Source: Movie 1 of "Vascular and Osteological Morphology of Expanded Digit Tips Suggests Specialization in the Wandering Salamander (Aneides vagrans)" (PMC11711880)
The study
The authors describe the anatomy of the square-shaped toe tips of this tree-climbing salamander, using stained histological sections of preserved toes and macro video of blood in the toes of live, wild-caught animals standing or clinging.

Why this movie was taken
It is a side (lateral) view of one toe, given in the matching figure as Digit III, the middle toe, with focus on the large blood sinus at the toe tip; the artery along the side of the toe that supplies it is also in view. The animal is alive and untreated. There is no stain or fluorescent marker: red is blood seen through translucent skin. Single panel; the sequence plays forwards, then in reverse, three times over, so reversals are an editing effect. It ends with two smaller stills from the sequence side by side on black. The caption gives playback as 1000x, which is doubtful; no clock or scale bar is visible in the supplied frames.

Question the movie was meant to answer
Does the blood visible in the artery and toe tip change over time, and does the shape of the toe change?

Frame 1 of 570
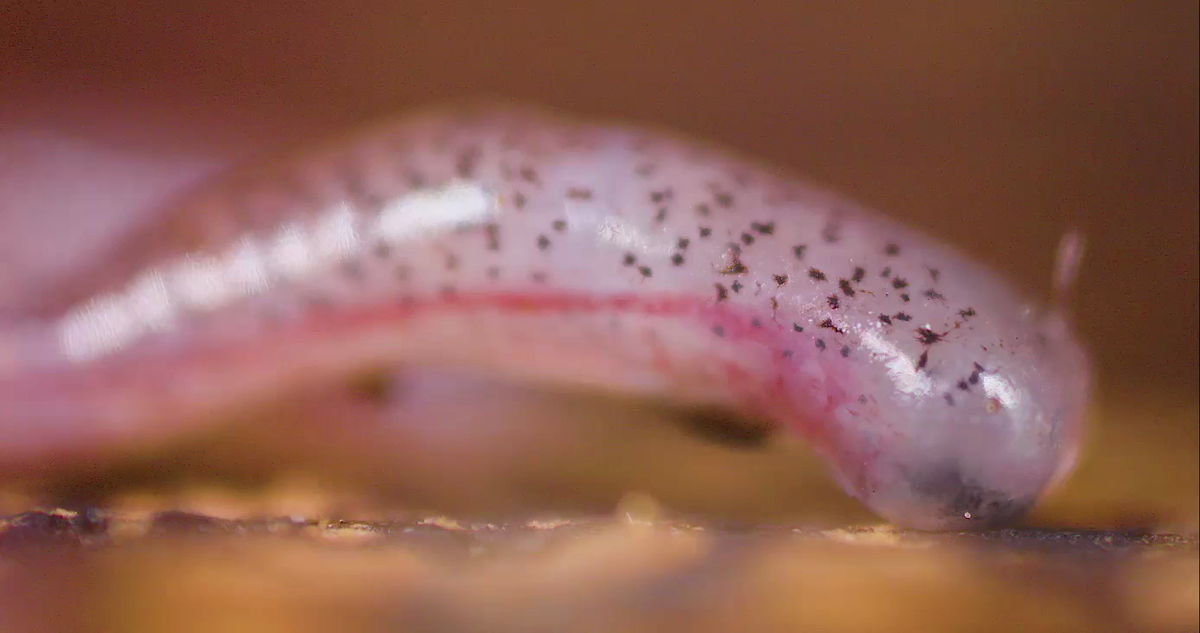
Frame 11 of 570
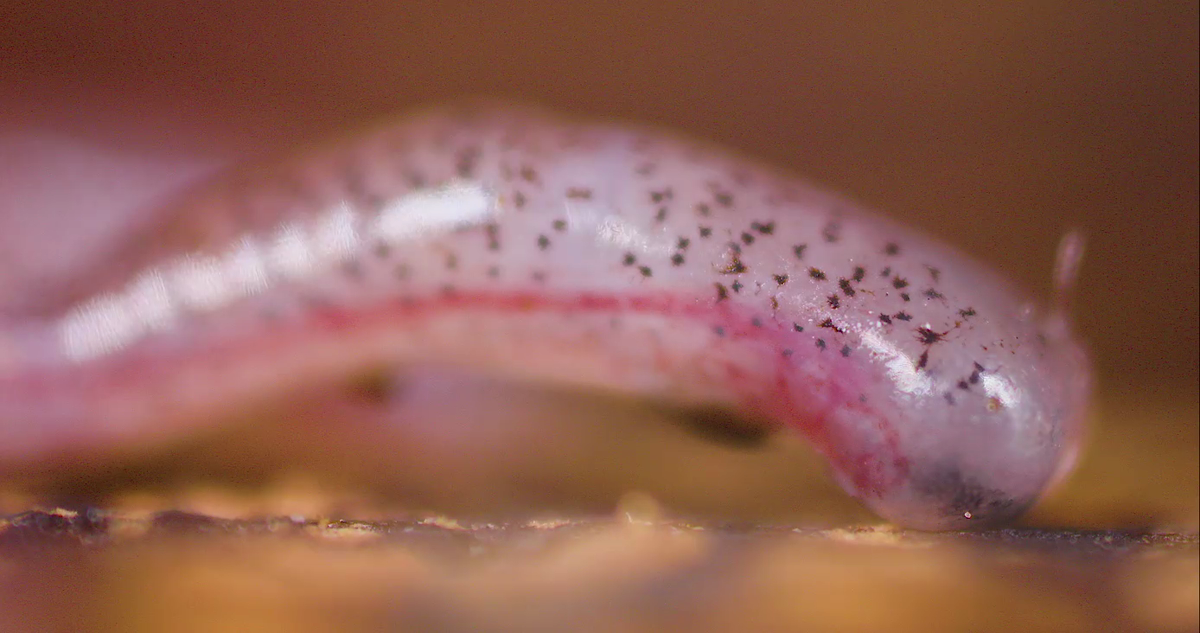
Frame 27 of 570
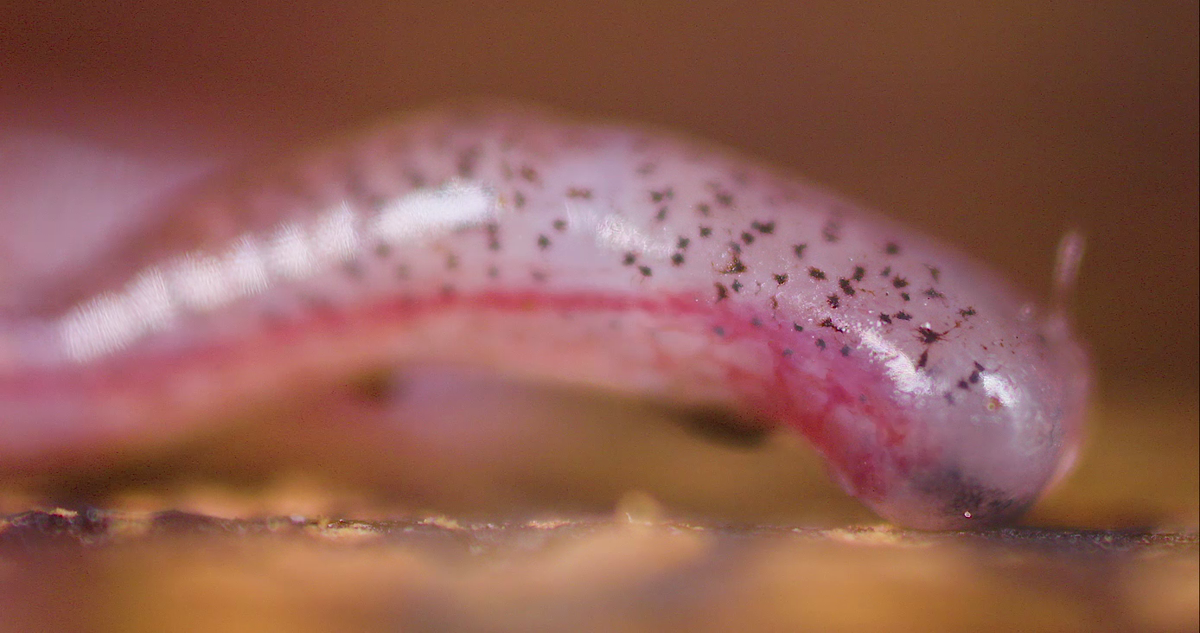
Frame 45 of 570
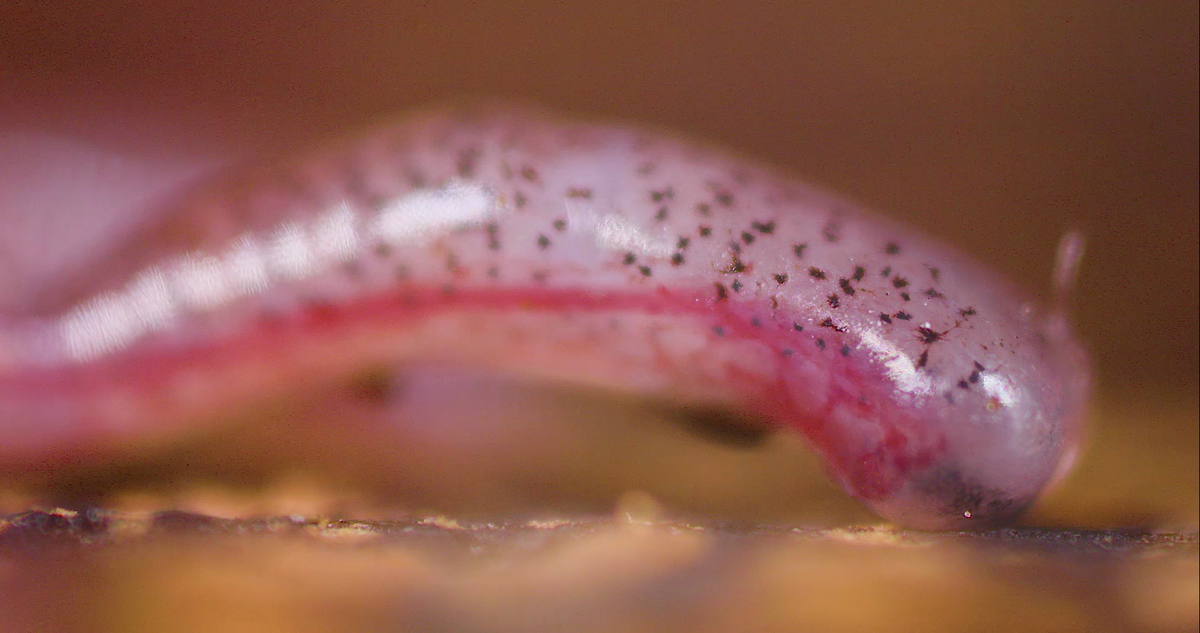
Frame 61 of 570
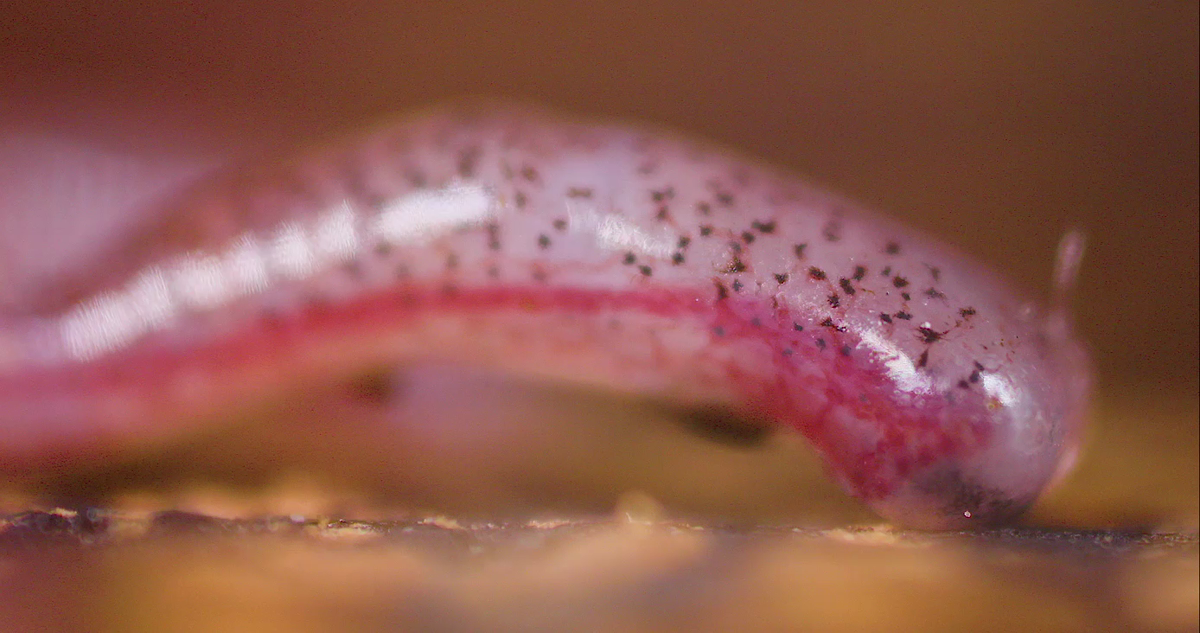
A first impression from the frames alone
The distal network reddens before the artery that supplies it looks fuller. Frames: by frame 27 the underside network has about two-thirds of its gain and the artery only about a third; the artery's main rise comes later, about frames 27 to 45. A simple bolus travelling down the artery should fill the artery first. Inference: local inlets may open first, or drainage may be restricted at the tip, with a larger supply rise following. An alternative is optical: thin superficial channels could saturate in colour early while the deeper artery keeps darkening.

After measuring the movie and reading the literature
Salamander toe tip reddens before its artery swells
In the one filling event filmed from the side, fine vessels under a climbing salamander's toe tip reddened faster, by roughly two to three seconds, than the already blood-filled artery leading to them; a second toe, filmed from below, did not show this order.

The tests that would settle the cause are missing. Flow direction could not be read from the film, colour cannot be corrected for depth, and the beginning of filling is not recorded. What follows concerns timing of visible blood in one event, in one toe.

When blood returns to this toe tip, does it show in the fine vessels under the tip before the artery leading there looks fuller? In 1 of 1 side-view events, yes. The film is one 86-frame filling, replayed and reversed. The network reached half its gain at frame 25, the artery at 32; between pixels of equal start and end redness, 21 and 31. Of 38 network blocks, 31 were ahead of every artery block. In the first 12 frames the network gained three times as much redness as the artery; between 27 and 45 the artery gained twice as much as the network. Steady background and about a pixel of drift rule out a lighting or movement artefact. The lead is perhaps 2-3 s, if the paper's 25 s spans the clip.

The claim must stay narrow. The artery was red from the start, so "before" means before it became fuller. Onsets are not firmly ordered: the network was already rising at frame 1, and the distal artery began at frame 2 (1-5.5). Subtracting overlying skin blush brings the artery's 20% point to frame 12, only about three frames behind the network channels, although half-times remain 29 and 20. Seven blocks were not earlier, and the deep far sinus filled after the artery. Movie 2, the only other filling, does not repeat it: one flank fills base to tip and the other nearly together.

Optics could contribute. A saturating colour response imitates much of the gap, but misfits beyond noise, and the weakly absorbed red channel keeps the lead. I give it 0.3. The plainest biological reading, inferred, is that a slack, drained network refills through an already open artery and the whole toe then gains blood; base and dorsal skin do redden later. Inlet opening, restricted drainage, or a draining vein remain possible.

The source paper shows this event as two stills, with artery widening and 25 s, but no order; all its figures were checked. Downstream-before-feeder change is known in mouse cortex, and frog toe sinuses were described as filling in sequence in 1922, cited by the paper but unread here. New is one measured order, not a rule.

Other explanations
1) Optical saturation as the main cause: 0.3. For: the best saturating map (k = 1.6) of the artery curve removes much of the early gap. Against: it misfits by +0.05 to +0.08 early and -0.11 late against noise 0.013; the lead stays in redness-matched pixels and in the weakly absorbed red channel (24 vs 38). Depth, scatter and camera tone curve uncorrected.
2) Local inlets open first, dilation then climbs the artery: 0.1. For: distal artery hinge 2 vs proximal 10; late widening. Against: distal and proximal half-times are equal (32), widening is slight, no inlet is resolved.
3) Restricted drainage: 0.1. For: late blush of base and dorsal skin. Against: a block upstream should redden the base early, yet it is last; no vein identified.
4) The flank vessel, or a vein over it, drains the tip: 0.1. The tip-first order would then be trivial. Figures 3 and 6 label it an artery; direction not measured.
Passive refill 0.4; these sum to 1, though optics may add to any of them.
5) Simple bolus down an empty artery: rejected, since the artery is red from frame 1.
6) Drift, light or editing: rejected.

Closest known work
PMC11711880 (opened, source), nearest: same event, same vessels; reports end states, not the order.
PMC7481125 (opened in passages): in mouse cortex, haemoglobin rise spreads from arteriole back to the upstream pial artery. Same downstream-before-feeder order; differs in animal, tissue, whisker stimulus, and measured diameters.
PMC6107968 (opened in passages): tree-frog pads are richly vascularised and pressure might alter them; no filling order.
PMC5215486 (abstract only): conducted dilation in rat arterioles.
Krogh et al. 1922: known only through the source paper's citation, not read, possibly the closest.
Left as new: a measured order in one salamander toe event.

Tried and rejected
Flow direction by kymograph: mottling is real, but cross-correlation peaks (0.07-0.22, changing sign) gave no direction. Repeats as replicates: same frames. Outline tracking for swelling: edge picks jumped, unused. Saturation as the whole cause: misfits. Blurred pink patch behind the toe is also early (half-time 20), but its gain is only 0.14 and it is out of focus, so not counted as a second toe. Movie 2 neck boxes have wandering redness, and the right tip dips before rising (gain 0.24); its order is therefore rough. Searches on toe sinuses, frog microcirculation and fingertip refill found no filling-order study.

